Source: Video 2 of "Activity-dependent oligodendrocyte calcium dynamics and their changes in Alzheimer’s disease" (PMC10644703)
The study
The authors use two-photon microscopy through a cranial window to record calcium in oligodendrocytes in the motor cortex of living mice, and test how neuronal activity, neurotransmitter receptor blockers and an Alzheimer's disease model affect it.

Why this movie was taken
The text cites Movies 2 and 3 together for the comparison of 5-month-old App NL-G-F/NL-G-F mice (Alzheimer's model) with age-matched controls. The file has no caption or label, so which genotype is shown is unsure. The calcium indicator GCaMP6 is expressed under the PLP promoter, mainly in oligodendrocyte-lineage cells, and brightens when calcium rises. The single panel appears to be pseudocoloured by intensity, from dark purple (low) through orange to white (high); the colour scale is not stated. Imaging was 100–250 µm below the brain surface, at 0.5 or 1 s per frame (which one is not stated for this file), without intervals; 500 frames. No clock or scale bar is seen in the supplied frames.

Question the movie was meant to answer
Does calcium signal in the cell body and processes change over time, and if so where, how often and for how long?

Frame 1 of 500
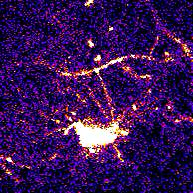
The cell body at the centre of this scene probably belongs to a myelinating oligodendrocyte in the motor cortex, since PLP-driven GCaMP6 is carried mainly by this lineage. It sends out several fine processes, and one long, thin one meets a thicker, gently curved segment at a T-shaped junction. That is how a process normally joins a myelin sheath, so the segment is probably an internode wrapped around an axon, with GCaMP6 in its thin cytoplasmic channels. Other short segments and bright spots may be sheaths or processes crossing the focal plane, from this cell or its neighbours.

In other work, oligodendrocyte calcium rises through membrane channels and receptors or by release from internal stores, and sheaths can signal separately from the soma. Neuronal activity can drive some of these events. The recording asks where and how often such events occur here, for a comparison of Alzheimer's-model and control mice; this animal's genotype is unknown.

At this moment GCaMP6 is strong in the soma and uneven along the internode, brightest near the junction. One frame cannot separate raised calcium from more indicator or thicker cytoplasm, and the soma is at the top of the display range, so further rises there could be hidden.

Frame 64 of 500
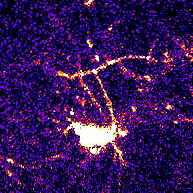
Calcium probably rises briefly in three separate parts of this scene, one after another. First, the internode's far stretch, beyond the junction and toward its thin side link, at least doubles its GCaMP6 signal around frames 14–26, peaking near frame 20 and staying above half-height for about 7 frames (3.5 or 7 s). The part next to the junction gains only about a third, and the bright spots beside the internode do not grow with it, so a rise confined to part of the sheath's cytoplasmic channels fits better than sharper focus. Local sheath transients are known in fish and mice (PMC10767123).

Second, a fine curved segment ending close to the soma, on the side away from the internode, brightens nearly fourfold over frames 48–61, peaking near frame 54. Its parent cell is uncertain.

Third, a second process running beside the first was a faint, broken line until frame 61, then more than doubles its signal within about three frames and reaches the internode. The first process weakens only slightly and the cell hardly shifts, so a calcium rise is the better reading, although this thin process could also have moved into focus. The saturated soma cannot show whether it took part.

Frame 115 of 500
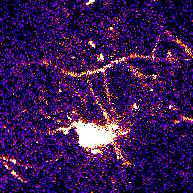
The oligodendrocyte probably signals in a short process on the soma's flank, the one pointing away from the two long processes. Its GCaMP6 signal roughly triples between frames 102 and 111, with a peak at frame 107 and about 5 frames above half-height (2.5 or 5 s), while the internode does not brighten with it.

The internode may also have signalled just beyond the junction, next to the stretch that rose earlier. It brightens by about 40% near frame 81 and again near frame 93, then declines by frame 100. The first process and the diagonal sheath-like segment beyond the internode's far end do not brighten with it, which favours a small local rise in the cytoplasmic channels over better focus, but the change is modest.

The second process stays bright until about frame 71 and is nearly lost by frame 81, completing one brief rise and fall. Its return at frames 112–115 is different: the first process loses most of its signal near the soma as the upper structures slide sideways, so movement probably brought the second into focus. Both causes therefore seem to act on the same process at different times. The saturated soma still reveals nothing about its calcium.

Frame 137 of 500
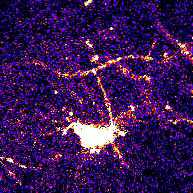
The oligodendrocyte shows no convincing calcium event here, and the internode's GCaMP6 signal changes little beyond flicker. The neighbouring stretches beyond the junction, which brightened earlier, stay visible without another clear rise and fall, so those candidates do not recur in these 22 frames, about 11 or 22 s.

The two processes instead change in opposite directions. The first regains a nearly continuous line to the internode by frame 119, while the second fades from about frame 117 and is almost gone by frame 130. The internode and junction also swing back relative to the soma by frame 117. Together, this strengthens the view that tissue motion brings different depths into focus in this interval. The second process's contact with the internode is uncertain: after frame 115 no clear junction is visible. An internode is usually supplied by one process, so this one may pass at another depth. The soma remains saturated, leaving its calcium unreadable.

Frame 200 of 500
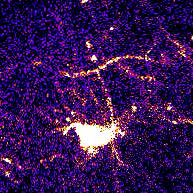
The oligodendrocyte is mostly quiet over these 63 frames, about 32 or 63 s, with only modest GCaMP6 changes in the short processes on the soma's flank. The one that flared near frame 107 is raised again by about half from roughly frame 155 to 172, and a finer neighbour nearly doubles for about 5 frames around frame 190. These could be small local calcium rises, but such thin structures beside a very bright soma are weak evidence on their own.

The internode firms up gradually around the junction, by about 20% between frames 170 and 200, without a sharp start, a peak or any travel along the sheath. A slow calcium drift, a slight depth change or both could do this.

The first process remains the strong one throughout and loses very little signal, and the second stays faint, so the cell has not tilted much apart from brief sideways jolts. This steady stretch is a useful baseline: the sharper rises seen earlier in the internode, the second process and the curved segment near the soma do not appear at random whenever the cell is watched. The soma is still saturated.

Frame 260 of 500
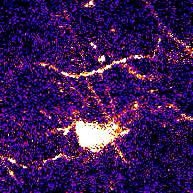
The second process flares between about frames 231 and 241, probably a calcium transient in that process. Its GCaMP6 signal roughly triples within about three frames and stays above half-height for 8 frames (4 or 8 s), lighting it from near the soma to the internode. Part of the signal continues as a faint line past the internode, so this process probably crosses above or below it toward other targets, which would explain the lack of a steady junction. The first process thins at the same time, so tilt may add to the effect, but the second falls back afterwards although the first does not recover its earlier strength.

Two other local events frame it. Small structures beyond the internode brighten at frames 225–235, and the curved segment near the soma, active around frame 54, rises again from frame 254 and is still high at frame 260.

The internode's slower gain is different. On the second process's side of the junction it strengthens from about frame 220 and joins a fragment isolated at frame 200, so the sheath extends further than it first appeared. The diagonal segment and the short branch strengthen over the same period as the first process weakens, which fits a slow depth change. The soma stays saturated.

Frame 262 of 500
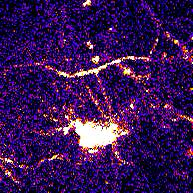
The oligodendrocyte was moved rather than newly activated over these two frames, about 1 or 2 s. The internode and the bright spots beside it slide relative to the soma, whose outline also changes. The first process, almost lost at frame 260, reappears at frame 261 and by frame 262 leaves its junction as a distinct thread, while the second loses its upper end. Tissue motion can therefore mimic a transient within a second or two, so brevity alone cannot establish one; a smooth rise and fall over several frames, in one structure only, is better evidence.

The internode stays strong around the junction, and the second process now stops short of it, again favouring the first process as the sheath's supply. The curved segment near the soma is still raised but falling by frame 262.

On the short branch-like segment beside the internode, beyond the junction, GCaMP6 signal gathers into a compact spot by frame 262. This could be a very local calcium rise or a cytoplasm-rich swelling coming into focus; its persistence will matter. The soma remains saturated.

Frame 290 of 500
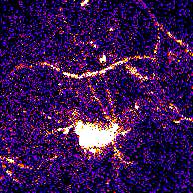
The fine curved segment near the soma probably has another calcium rise, peaking near frame 269 at about three times its baseline GCaMP6 signal and fading by about frame 278. It follows the rise near frame 259 after only a partial fall, so the two may be one stuttering episode in the same compartment. The lower edge sheath gains about half at this time, and its neighbour changes little.

The compact spot on the branch-like segment was probably not a lasting calcium rise. It holds through frame 267, but by frame 271 the signal is spread along a straighter, wider band, hooked again at frames 281 and 285 and band-like at frame 290. The band appears when the internode sits further sideways relative to the soma and the diagonal sheath-like segment sharpens, which suggests tissue movement showing different depths of one cytoplasm-rich structure.

The internode stays strong around the junction. Its far stretch, near the thin link, brightens by nearly half around frame 265 and then dims, while the opposite end shows further in the band-like frames, so tilt probably explains that change. The first process reaches the junction clearly at frame 285, supporting it as the sheath's supply, but by frame 290 both processes are broken. The soma remains saturated.

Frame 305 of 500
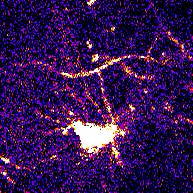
The oligodendrocyte shows its wiring more clearly here but no convincing calcium transient over these 15 frames, about 8 or 15 s. The first process is already joined to the internode by frame 293 and forms a nearly unbroken thread from soma to junction at frames 303 and 305, strengthening the case that it supplies this sheath. The second process is partly visible beside it at the same time, as at frames 293 and 295, without forming a junction. This fits a separate process passing the internode at another depth.

GCaMP6 stays strong around the junction, while the internode's opposite end flickers and nearly disappears by frame 305. The diagonal sheath-like segment breaks up too, so focus is likelier than a calcium fall. A thin link between that segment and the internode's far end recurs throughout; it could be a cytoplasmic connection or a simple crossing. The soma remains saturated.

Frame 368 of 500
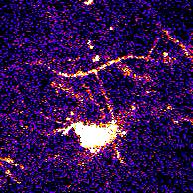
Calcium probably rises in two new places, while the internode itself stays steady. Around frames 328–341 the diagonal sheath-like segment's outer stretch, past the point where the internode's thin link meets its line, roughly triples its GCaMP6 signal, staying above half-height for about 8 frames (4 or 8 s). The stretch nearer the edge of the field changes little, so this looks like a rise confined to part of one sheath or process.

From about frame 356 a third process brightens. It runs on the side of the second process away from the first, ends beneath the internode's opposite end, and had been only a faint line. Its outer part reaches more than twice its baseline by frame 368, as a diffuse band. The first two processes show no comparable rise, and the cell has not moved to a new position, so a slow calcium rise in this process is likelier than refocusing, although part of it lies slightly out of focus.

The short process on the soma's flank also brightens for about 3 frames near frame 337. The thin link persists through all this, which makes it a real fine process or channel; it reaches the diagonal segment in projection, but true contact is unproven. The soma remains largely saturated.

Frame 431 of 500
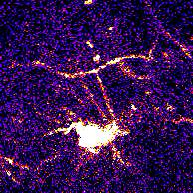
A myelin sheath-like segment at the edge of the field, away from this oligodendrocyte's soma, gives the clearest local calcium transient yet. Its GCaMP6 signal climbs from frame 369, becomes a thick saturated band, peaks near frame 377 at about three times baseline or more, and is back near baseline by frame 391. It stays above half-height for 14 frames, about 7 or 14 s. The segment running beside it does not brighten, so focus cannot easily explain it. Calcium entry or store release confined to one sheath's cytoplasmic channels would fit; its parent cell and trigger are unknown.

The oligodendrocyte's third process is still bright when the edge sheath flares and fades only by about frame 386, making its own rise about 30 frames long (15 or 30 s). The overlap could mean a shared cue, or chance.

The internode's far stretch is up by roughly 40–50% near frames 380 and 388, too little to call a linked event. The second process brightens near the soma at frames 386–400; the first thins in some of these frames as the cell shifts, so movement probably contributes. A short process on the soma's flank doubles briefly around frame 430. The soma remains saturated.

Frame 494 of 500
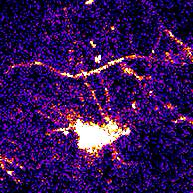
The oligodendrocyte's internode probably signals at both ends here, at different times. Its opposite end, far past the second process, rises to nearly three times baseline and peaks at frame 438, within frames 431–442. The far stretch near the thin link then doubles, peaking at frame 465 and above half-height for 6 frames (3 or 6 s). That is where GCaMP6 rose near frame 20, so this compartment has signalled twice. Each time the rest of the sheath changes much less, so the internode seems to hold separate calcium domains.

The second process brightens again between these events, most at frames 446–454, and again a faint continuation shows past the internode. This supports a calcium rise in a process that crosses the sheath, though movement affects some frames. A sheath at the field's opposite edge from the earlier edge transient nearly doubles around frame 443, and a fine branch leaving the soma on the side away from the internode roughly triples at frames 466–479.

From frame 476 to 492 the diagonal segment, the short branch and the internode's opposite end strengthen together as the first process loses half its signal. That shared change points to tilt, though calcium could add to it. The soma stays saturated.

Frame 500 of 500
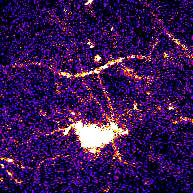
The oligodendrocyte ends the recording without a new calcium transient in these last frames. Within one frame, at 495, the first process becomes a nearly continuous thread to the internode, and it still reaches the junction at frame 500, while the second becomes fainter. The internode had just jumped sideways and returned, so movement explains the change better than calcium entering the first process. The internode stays strong around the junction as its opposite end thins to a broken trace.

The third process is again only a faint line beside the second, as it was before its long rise around frames 356–386, so that rise was a single episode in this recording.

Across the movie, brief local GCaMP6 rises appear in processes, in separate stretches of the internode and in neighbouring sheaths, usually one structure at a time. The edge sheath's rise near frame 377 is the strongest, and the internode's far stretch, the curved segment near the soma and the second process each rise more than once. The saturated soma leaves its own calcium unknown.

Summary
This probable oligodendrocyte carries GCaMP6 from its soma through fine processes into a curved, sheath-like internode, which the first process meets at a T-junction (frames 1, 137, 500). Over 500 frames, about 250 or 500 s, calcium probably rises many times, briefly and locally. The internode's far stretch rises near frames 20 and 465, and its opposite end near frame 438. The second process flares near frames 65, 235 and 452, and a third process rises slowly over frames 356–386. A curved segment near the soma rises near frames 54, 259 and 269, a short process on the soma's flank near 107, the diagonal segment's outer stretch near 333, a sheath at the edge of the field near 377, and a fine branch from the soma near 471. These structures mostly brighten one at a time, while neighbours stay steady. Tissue movement also alters the picture, within 1 or 2 s at frames 260–262, and explains slower shared changes such as the internode's gain from frame 220 and the joint brightening at frames 476–492. Local transients in individual sheaths are known from other work (PMC10767123). The soma stays saturated.

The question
Yes for processes and sheaths: GCaMP6 signal changes over time in both. About fifteen rises of roughly twofold or more stand out, from none in the quietest stretches, such as frames 290–305, to several within 60 frames near the end. Most last 5–10 frames at half-height (about 2.5–10 s, depending on frame rate); the edge sheath lasts 14 (7 or 14 s) and the third process about 20 (10 or 20 s). No equally large local falls occur, which argues against random focus changes as the general cause, but some events, especially in the thin second process, may include movement. Amplitudes are minimum estimates because the display saturates. The soma cannot be answered. A rate per cell is uncertain, since several active segments have unknown parents, and with genotype unknown nothing here bears on Alzheimer's disease.

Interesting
The internode rises at one end near frames 20 and 465 and at the other near frame 438, with little change between. This suggests separate calcium domains in one sheath. Confidence is moderate, because tilt can favour one end. A calcium-insensitive fluorophore imaged alongside GCaMP6 in volume would decide.

When the second process brightens (frames 64–67, 232–243, 446–454), a faint line continues past the internode. It probably crosses the sheath rather than supplying it; in optic nerve, single oligodendrocytes were never seen to myelinate one axon twice (PMC5102443). Confidence is moderate. Z-stacks or correlated electron microscopy would test this.

The third process's long rise (frames 356–386) overlaps the edge sheath's flare (frames 369–391). A shared cue, such as a released transmitter, could reach both, or this is chance. Confidence is low, with one coincidence. Recording local neuronal activity, or blocking receptors while imaging both sites, would separate these.

